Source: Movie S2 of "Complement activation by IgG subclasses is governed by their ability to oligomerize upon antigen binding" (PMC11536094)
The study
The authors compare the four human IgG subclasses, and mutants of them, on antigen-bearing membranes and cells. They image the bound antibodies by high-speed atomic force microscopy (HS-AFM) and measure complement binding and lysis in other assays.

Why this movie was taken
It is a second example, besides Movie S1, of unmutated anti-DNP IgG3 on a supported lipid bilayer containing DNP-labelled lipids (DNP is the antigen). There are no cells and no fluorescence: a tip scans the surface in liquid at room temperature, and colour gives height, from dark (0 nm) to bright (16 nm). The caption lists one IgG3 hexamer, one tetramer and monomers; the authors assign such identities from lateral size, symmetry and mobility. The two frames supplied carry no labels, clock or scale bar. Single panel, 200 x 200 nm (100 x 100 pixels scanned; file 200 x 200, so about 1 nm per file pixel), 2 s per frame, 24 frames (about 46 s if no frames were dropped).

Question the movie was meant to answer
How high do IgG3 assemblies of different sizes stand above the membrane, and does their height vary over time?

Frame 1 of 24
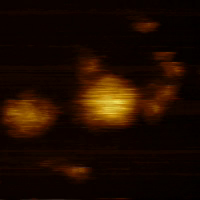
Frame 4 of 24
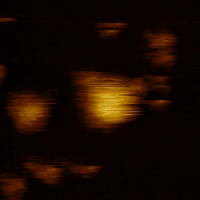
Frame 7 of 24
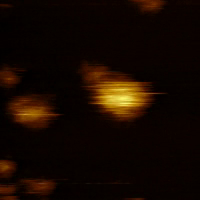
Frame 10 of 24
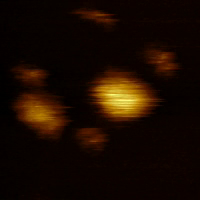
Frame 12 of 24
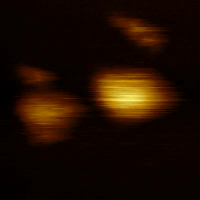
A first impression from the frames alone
The hexamer's platform changes height by about 3 nm over tens of seconds, independently of the tetramer. Seen: the hexamer core is lowest in the first frames, becomes compact and higher around frames 7-8, peaks around frames 17-19, then loses about half of the gain by frames 22-24. The tetramer in the same scans does not follow, and if anything looks dimmer and grainier when the hexamer is tallest. The first rise comes with a narrower tall region, as expected if leaning Fcs become upright. Inference: the Fc platform on long IgG3 hinges may drift slowly between more folded or leaning and more upright states, so the height at which C1q docks would vary in time. Main alternative: image sharpness also changed between frames 12-13 (smooth, broadened) and frame 14 onward (finer texture), so a change of tip or force acting mostly on the tallest, softest object could contribute.

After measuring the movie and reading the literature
One IgG3 hexamer slowly changes apparent height
In one of four IgG3 six-antibody clusters examined, the top appears to rise by about 3 nm and sink again by about 2 nm over 46 seconds while its neighbours do not follow closely, but no scanning-force record exists and a change of tip or force could explain it.

The deciding test, hexamer height against scanning force, cannot be run from this file, and the best available repeat came out against the claim. What remains is a clear height change in 1 of 4 IgG3 hexamers, cause unknown.

An IgG3 hexamer carries six Fc domains as a platform on which C1q docks. The first reader saw this platform change height slowly and on its own, and proposed leaning Fcs becoming upright.

The height change is there. After colour was converted to height, the hexamer core rises from 10.8 nm (frames 1-5) to 13.9 nm (17-19) and falls to 12.0 nm (22-24). It is ordered in time: lag-1 autocorrelation 0.78, frame-to-frame noise about 0.46 nm. On shared scan lines with one local baseline the hexamer goes 11.5, 14.7, 13.0 nm while the tetramer goes 6.1, 6.8, 7.9 nm, and monomers stay near 5-6 nm. Independence is imperfect: the two assemblies rise together early (rho +0.64, frames 1-13) and oppose later (-0.71, frames 14-24).

The mechanism offered is not supported. Narrowing occurs around frames 6-8, when the tetramer shrinks too; at peak height the outline is unchanged and volume is largest. Tip state also changed.

No other movie repeats it. In Movie S1 the centre hexamer drops 1.2 nm in a step when the field moves, and monomers and the second hexamer drop too: a shared, probably instrumental change. Movie S4 shows only abrupt changes. Settled IgG1 in Movie S3 is flat, yet in its first frames that short-hinge hexamer jumps by 2.4 nm beside a steady monomer. A tall assembly can therefore vary while a short one does not, without a long hinge.

The source paper tracks this hexamer and plots its spread, 13.5±1.7 nm, with IgG1 at ±0.6, but none of Figs 2-4 or S1 plots height against time. It describes slowly moving lower parts and ties elevation to Fab arrangement. Cryo-ET (PMC10328927, opened) shows raised IgG3 platforms and predicts lower ones for widely spaced binding.

My view: a real apparent-height excursion in one object. Tip or force effects (about 45%) are slightly ahead of true platform movement (about 40%); composition change is about 12%. What is new is only the time order of an already published spread. Raw height with set-point and error channels, and several hexamers per field, would decide.

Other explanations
1. Real slow change in elevation of the Fc platform as hinges and bivalently bound Fabs rearrange (about 40%). FOR: hexamer-specific in S2; settled IgG1 hexamer is flat (SD 0.32 nm); authors see slowly moving lower parts around IgG3 platforms and tie elevation to Fab proximity; cryo-ET finds IgG3 platforms at 22±3.5 nm and notes that widely spaced binding would lower them. AGAINST: 1 of 4 IgG3 hexamers; S1 and S4 do not repeat it; no outline contraction or constant volume, so the reader's 'leaning Fcs become upright' evidence fails.
2. Composition change, a neighbour joining or a molecule landing on top and leaving (about 12%). FOR: a low lump at the hexamer's upper left in frames 1-8 is gone by 9, and volume then rises. AGAINST: height rises from frame 6, before the lump goes, and falls later with no visible departure; tip-broadened volume cannot count molecules.
3. Baseline, z drift, colour scaling or repeated frames (under 3%): excluded by same-line measurement and stable monomers and by non-identical consecutive frames (correlations 0.83-0.96).

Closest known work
Nearest: PMC11536094 (source, opened): same object, height spread reported and plotted, larger than IgG1; no time course and no hexamer-tetramer comparison. Left as new: only the time order of that spread in one hexamer.
PMC10328927 (opened, passages): cryo-ET of IgG3 platforms at 22±3.5 nm (n=100) against about 11 nm for IgG1; widely spaced binding predicted to lower the platform. Same structural idea; static, no single platform followed.
PMC12257888 (opened, passages): same HS-AFM assignment method and IgG3 Fc-Fc dissociation rates; passages found give no height-versus-time.
PMC6981440 (opened, passages): HS-AFM of anti-GM1 IgG hexameric rings and C1q visits; no height drift in passages found.
PMC8371214, PMC11055898 (search summaries only, not opened): extended or mobile IgG3 Fc in solution or simulation.

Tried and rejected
Movie S1 as a repeat: rejected; the fall is a step at a field shift, shared by monomers and the second hexamer, and my earlier lag-1 of 0.67 came from that step. Constant-volume narrowing: rejected. Line baseline or one global scale as cause in S2: rejected. Fixed-offset ghost by autocorrelation: no clear peak. Tetramer as fully independent ruler: weakened by a shared trend. Early S3 as clean negative control: it is not. S3 hexamer against its edge neighbour, frames 4-16: no clear link (rho 0.30, p=0.31). Volume as molecule count: unusable with changing tip width.

